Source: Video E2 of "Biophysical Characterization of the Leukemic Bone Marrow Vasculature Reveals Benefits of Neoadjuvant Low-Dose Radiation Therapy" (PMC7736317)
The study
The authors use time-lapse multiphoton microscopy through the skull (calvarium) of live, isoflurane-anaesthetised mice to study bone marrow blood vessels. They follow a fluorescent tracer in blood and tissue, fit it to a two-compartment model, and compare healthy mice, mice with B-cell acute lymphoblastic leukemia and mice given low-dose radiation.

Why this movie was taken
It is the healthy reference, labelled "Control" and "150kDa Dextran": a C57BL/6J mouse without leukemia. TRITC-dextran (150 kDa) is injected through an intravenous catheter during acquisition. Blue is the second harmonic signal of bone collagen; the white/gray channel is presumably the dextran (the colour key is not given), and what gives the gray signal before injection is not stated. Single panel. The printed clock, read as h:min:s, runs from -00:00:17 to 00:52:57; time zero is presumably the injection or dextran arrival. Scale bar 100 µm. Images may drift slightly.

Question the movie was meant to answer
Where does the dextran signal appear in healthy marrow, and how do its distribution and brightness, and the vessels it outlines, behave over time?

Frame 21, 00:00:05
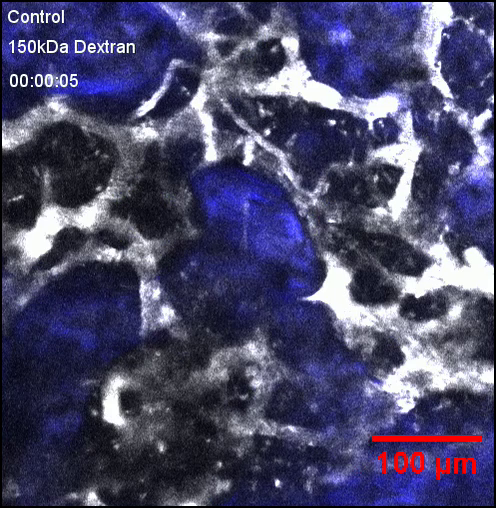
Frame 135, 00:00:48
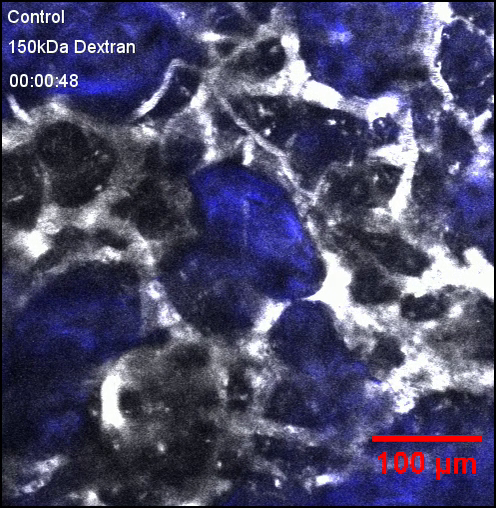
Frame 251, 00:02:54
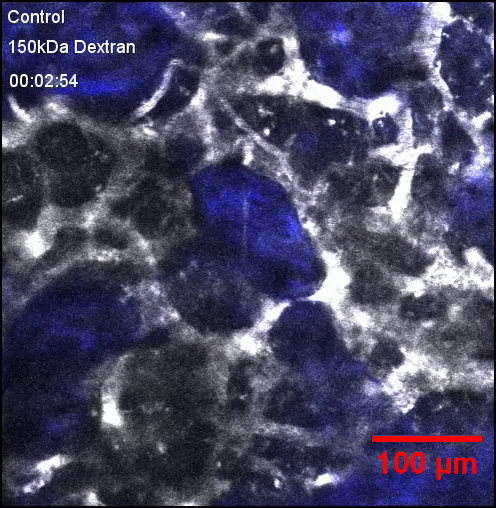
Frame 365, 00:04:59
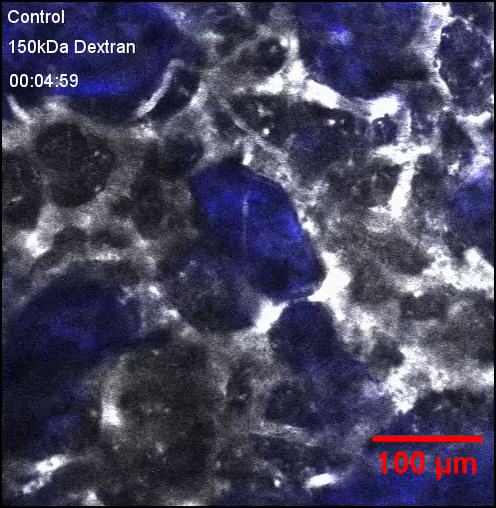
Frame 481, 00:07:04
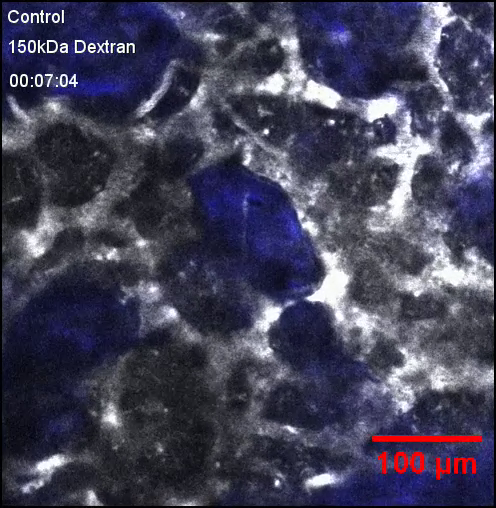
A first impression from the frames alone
Large dextran appears to enter blood-forming tissue in some parts of one healthy marrow field but not in others. Seen: from 48 s to about 5 min the islands right of the prominence turn gray and their borders soften, although collagen signal is falling and neighbouring vessels hold steady or dim. The rounded left-hand islands stay dark and sharply bounded. Established knowledge: marrow sinusoids are leakier than arterioles and most other vessels. Inference: wall permeability, cell packing or plasma supply may differ over about 100-200 µm, so one permeability value per field could average two kinds of tissue. Left vessels are also dimmer, so a weaker plasma source or optical depth could produce the same pattern.

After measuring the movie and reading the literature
Healthy marrow takes up large dextran patchily
In one field of one healthy mouse, a large sugar tracer leaking from blood vessels clearly filled a cluster of four pockets of blood-forming tissue within five to seven minutes but barely entered five others about 100 to 200 micrometres away; why they differ is untested.

Marrow between calvarial vessels sits in rounded islands, dark when dextran first arrives. The cause of what follows cannot be tested here: there are no z-stacks, vessel or cell markers, second tracer or second healthy movie.

Seen: between 48 s and 7 min all 9 marrow islands measured right of the bone prominence brighten by at least 9 grey levels, and none of 5 left islands by more than 7, while bone fades. Right borders dissolve; left islands stay sharp and dark even when brightened. Two further places under collagen signal, lower centre, do not fill. The observation is confirmed, but a strict left/right rule is not: after division by local vessels only 4 of 9 right islands, R3-R6, exceed every left island, and one bottom-left island reaches the upper left range. Vessels dim on both sides; clipping hides part of this on the right.

The left is optically dimmer, 1.2- to 1.6-fold, so depth contributes. Yet the pooled tissue/vessel ratio rises from 0.146 to 0.194 on the left and 0.172 to 0.333 on the right by 17 min, when clipping has largely gone. The rise is greatest in island centres and later clears, as expected of exchange with tissue fluid. Drift in the plane is small and collagen on the right stays in focus, though axial shift is not excluded, especially at lower left.

A two-compartment fit gave a volume-like K1/k2 of 0.08-0.18 in 5 left islands; 6 of 7 right islands lay above this, one did not. Inflow K1 did not separate the sides (p = 0.53), but two small left islands fit unreliably, R3 and R4 fit poorly, and right input curves may contain tissue signal. Accessible space between cells is therefore a candidate alongside vessel leakiness; neither is established.

Patchy filling also appears in the irradiated and leukemic movies and, by eye, in another healthy field in Fig. 2B. The paper plots one tissue curve per mouse and selects tissue by an uptake threshold; weakly filling islands may be left out instead of averaged in, which I infer without having seen the masks.

Unequal leakage in normal calvarium is known: the same 150 kDa dextran leaks around Sca-1-low but not Sca-1-high vessels (PMC8351342), and Nestin-associated vessels are less permeable (PMC5598545). This is a new case of a known kind, in one field of one mouse. What remains new is the island-by-island time course. Raw z-stacks with vessel markers and a small tracer would decide.

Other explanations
1. Depth or attenuation on the left: partly true. Left puncta before injection are 80 vs 132 (99th percentile) and left vessels 144 vs 169 at 48 s, about 1.2-1.6-fold. Peak left rise is 2.7 vs 22 grey levels on the right, and ratio gain at 17 min 0.05 vs 0.16. Likely a contributor; about 0.15 as main cause.
2. Sinusoid moving into plane or axial drift: the left and bottom-left do change (left collagen correlation 0.27 at 7 min, though little collagen is there; lower structures change between 5 s and 48 s). On the right the vessel pattern also decorrelates (0.77 at 7 min) while collagen stays at 0.80. Several islands rise together and clear. No z-stack; about 0.1.
3. Different plasma supply: left vessels fall faster to 7 min (partly clipping on the right) and left input curves fall more to 17 min; between 7 and 17 min the pooled sides fall alike, 0.73 vs 0.74. About 0.1.
4. Autofluorescence, collagen or bleaching: rejected, these fall.
5. Wall permeability alone, or cell packing alone: neither shown nor excluded.

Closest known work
Nearest: PMC8351342 (opened). 150 kDa TRITC-dextran in normal mouse calvarium leaks preferentially around Sca-1-low vessels and not Sca-1-high arterioles. Same tracer, tissue and kind of patchiness; it has a vessel marker that this movie lacks. What is left as new is only the island-by-island time course in one healthy field.
PMC5598545 (opened): in normal marrow Nestin-associated vessels are less permeable than Nestin-negative ones; AML-engrafted areas leak more than non-engrafted ones.
PMC12625855 (opened): tissue/vessel intensity ratio as a marrow permeability index with 40, 70 and 2,000 kDa dextran; no within-field comparison in passages read.
PMC7736317 (source, opened): femoral cell count correlates negatively with dextran content, compatible with packing at whole-femur scale.
Itkin 2016 and Lassailly 2013 are cited in PMC5598545; not opened.

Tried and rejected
Collagen bleed-through and bleaching (wrong sign). Lateral drift (too small). Pure vessel haze (would fall with plasma; a haze term did not absorb the rise). A strict left/right rule: by local-vessel ratio only 4 of 9 right islands exceed all left ones, and BL reaches 0.25. My earlier wording that volume separates the islands 'more than inflow' is withdrawn: the K1 test (p = 0.53) rests partly on two badly conditioned left islands. Tile map of ratio gain with a global Otsu vessel mask: control 10th/50th/90th percentile -0.02/0.04/0.12, 4 Gy 0.01/0.24/0.56, ALL 0.06/0.20/0.39. The method finds strong filling where visible, but the control effect is small on this measure and bone edges are included. Searches found no island-scale kinetic map in healthy calvarium; limited to open papers.

